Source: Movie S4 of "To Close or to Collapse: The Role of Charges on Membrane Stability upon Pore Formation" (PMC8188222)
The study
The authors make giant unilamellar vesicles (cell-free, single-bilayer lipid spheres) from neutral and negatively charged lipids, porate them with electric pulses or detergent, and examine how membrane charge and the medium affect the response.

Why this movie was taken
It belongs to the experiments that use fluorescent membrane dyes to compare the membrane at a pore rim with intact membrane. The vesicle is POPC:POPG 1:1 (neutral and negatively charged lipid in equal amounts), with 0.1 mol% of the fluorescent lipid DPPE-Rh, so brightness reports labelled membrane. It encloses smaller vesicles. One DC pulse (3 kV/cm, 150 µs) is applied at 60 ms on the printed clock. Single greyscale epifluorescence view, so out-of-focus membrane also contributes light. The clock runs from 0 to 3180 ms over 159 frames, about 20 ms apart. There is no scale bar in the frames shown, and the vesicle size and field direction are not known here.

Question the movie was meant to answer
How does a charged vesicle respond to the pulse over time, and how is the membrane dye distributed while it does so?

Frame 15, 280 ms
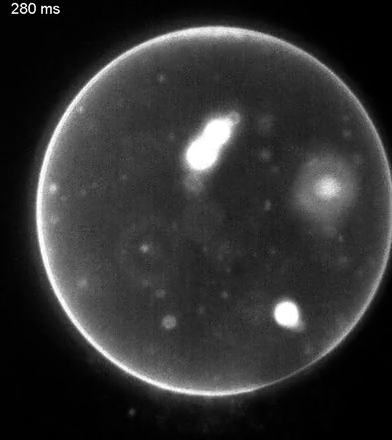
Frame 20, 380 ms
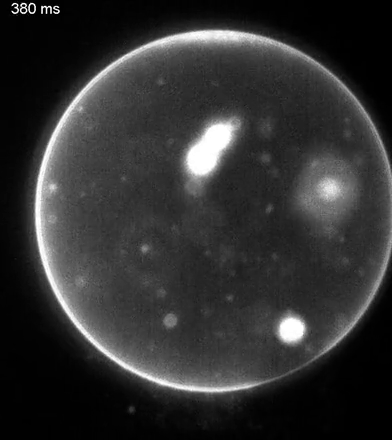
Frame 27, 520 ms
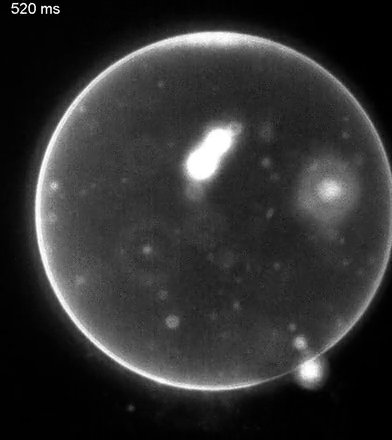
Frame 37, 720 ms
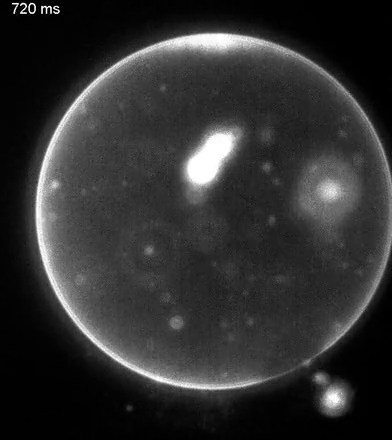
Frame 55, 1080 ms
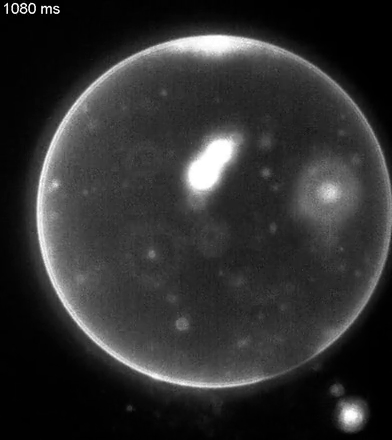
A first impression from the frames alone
Flank spots creep toward the cap while the lumen flows toward the pore: possible visible membrane flow into the cap. Seen: from about 280 to 1800-1880 ms, two spots close to the flank move toward the cap pole by roughly 2% of the vesicle diameter (estimated by eye from the sheets). Over the same time the bright pair and dim vesicles farther inside move the opposite way, toward the outlet. The midpoint between the poles hardly moves. The brighter spot stops advancing at about the time the cap stops growing. Known: if a sphere loses about 6% of its area into a sink at one pole, membrane near the equator should slide toward that pole by about 3% of the diameter, slightly less while a pore is also closing. Inference: the spots may ride on or beside the bilayer and report membrane streaming from the pore side into the cap. That would favour stored bilayer over dye enrichment. Main alternatives are slow rotation of the vesicle (the hazy body on the other flank moves slightly the other way) or lumen recirculation.

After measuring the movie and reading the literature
Leaking vesicle's skin appears to slide poleward
In one electrically punctured lipid vesicle, small spots just inside the membrane of both upper flanks creep about 1 to 1.7 micrometres towards a bright cap far from the hole, against the leaking fluid in the middle, which is what a membrane being drawn into the cap would do.

What could not be tested comes first. This is one vesicle; no other opened movie combines a cap with tracers. Nothing shows that the spots are attached to the membrane, or that the cap is folded bilayer rather than concentrated dye.

After the pulse this charged vesicle keeps a pore open at the lower right, expels an internal vesicle and shrinks, while its top pole brightens. The first reader saw two left-flank spots creep towards the bright cap while the interior drained the other way.

The creep is real. Of 15 near-rim spots tracked throughout, all 8 at or above mid-height moved capward, 5 on the left and 3 on the right, by 2.1-3.6 degrees. Below mid-height the picture is mixed: 3 of 7, all on the pore side, moved away from the cap. Rotation cannot carry both upper flanks the same way; alone it removes almost none of the displacement. The effect persists after the outline becomes round.

Need the membrane move? I computed viscous flow inside a sphere draining through the observed pore at the measured rate. With a wall that does not slide, fluid near the flanks never flows capward. Letting the wall slide towards the cap, by the amount the lost contour area demands, cuts the error for six near-rim spots from 6.16 to 2.39 px, with a fitted slip 0.96 of the prediction; eleven loosely chosen spots give 1.06. The model also turns the pore-side spot the right way, and the cap is the best of 18 sink directions tried.

Some numbers go against this. Interior spots prefer a slip of 0.42 and an outflow of about two thirds of the measured loss; unknown depth may explain that but was not measured. A simpler angle comparison gives half the predicted shift. The saturated cap grew mostly before frame 55, earlier than the spots moved, so the reader's matching stop is not supported. Movement fades as the pore closes near frame 110.

The source paper describes shrinkage, slow closure and rim membrane turning into tubes, called partial bursting. Figures S1A, S5B and S5D display a bright side away from the pore without comment, and S4C appears to crop this movie below the cap. I found no surface flow in what I read. Membrane-lumen coupling itself is known.

So motion of spots is seen, wall motion is inferred (about 82%), and storage of bilayer in the cap is untested (about 60%). It is a new case of known physics in one vesicle.

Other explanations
1. Rigid rotation. Against: 3 of 3 right and 5 of 5 left spots at or above mid-height move capward; rotation alone leaves 2.53 of 2.58 deg and does not improve the static-wall flow fit, 6.16 to 6.15 px. For: right-flank spots below mid-height do go down, but the pore outflow also predicts that. 3%.
2. Lumen recirculation past a static or evenly shrinking wall. For: spots may be free lumen vesicles, and outflow explains the interior and the pore-side spots. Against: the Stokes model has the wrong sign near the upper flanks. 6%.
3. Frame, shape or focus artefact. Against: contour-relative angles, persists from the round stage; large refocus is after frame 115. For: contour radius depends on focus. 6%.
4. The wall moves but the cap is only a tension sink, or other places (rim tubes, out-of-plane sites) store part of the area. Not excluded; about 20% within the wall-motion case.

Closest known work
Nearest opened: PMC8188222 (source, passages and figures above): same vesicle; reports area consumption into tubes, size decrease and slow closure, with tubes at the pore rim. Left as new: in this one movie, a capward near-wall flow, matched in size to area loss, with the sink away from the pore.
PMC13333194 (opened, passages): domain and bead tracking shows membrane and lumen flow coupled in a giant liposome; same coupling, but driven by a swimming alga, no pore or area sink.
PMC11481189 (opened, passages): oxidised vesicles lose area by tubule budding, then burst with rim tubules or curling; no tracked wall flow to a distant cap in the passages read.
PMC10919074 (opened, passages): charge asymmetry destabilises porated vesicles; no surface flow in passages read.
PMC8564416 and PMC6081385 (not opened, abstract openings only): membrane area held in lumen nanotubes; inward tubes in charged electroformed vesicles.

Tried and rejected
Rigid rotation. Static-wall outflow. Ellipse recovery (persists from frame 27). Whole-vesicle drift (centroid moves 1.4 px). Cap area as the clock (saturates early). S9 as tracer control (inconclusive). Parabolic profile with wall intercept -9.4 px (95% -13.0 to -4.6): kept only as a rough check, because its flux (3.3 px) does not balance and depth is unknown; superseded by the Stokes test. Jumpy or multi-object tracks not relied on. A check's 'rotation only resid 0.94' had the mean removed; a check gives the correct rms. My first report stated 7 of 7 without the full denominator; corrected here to 8 of 8 above and 12 of 15 overall.

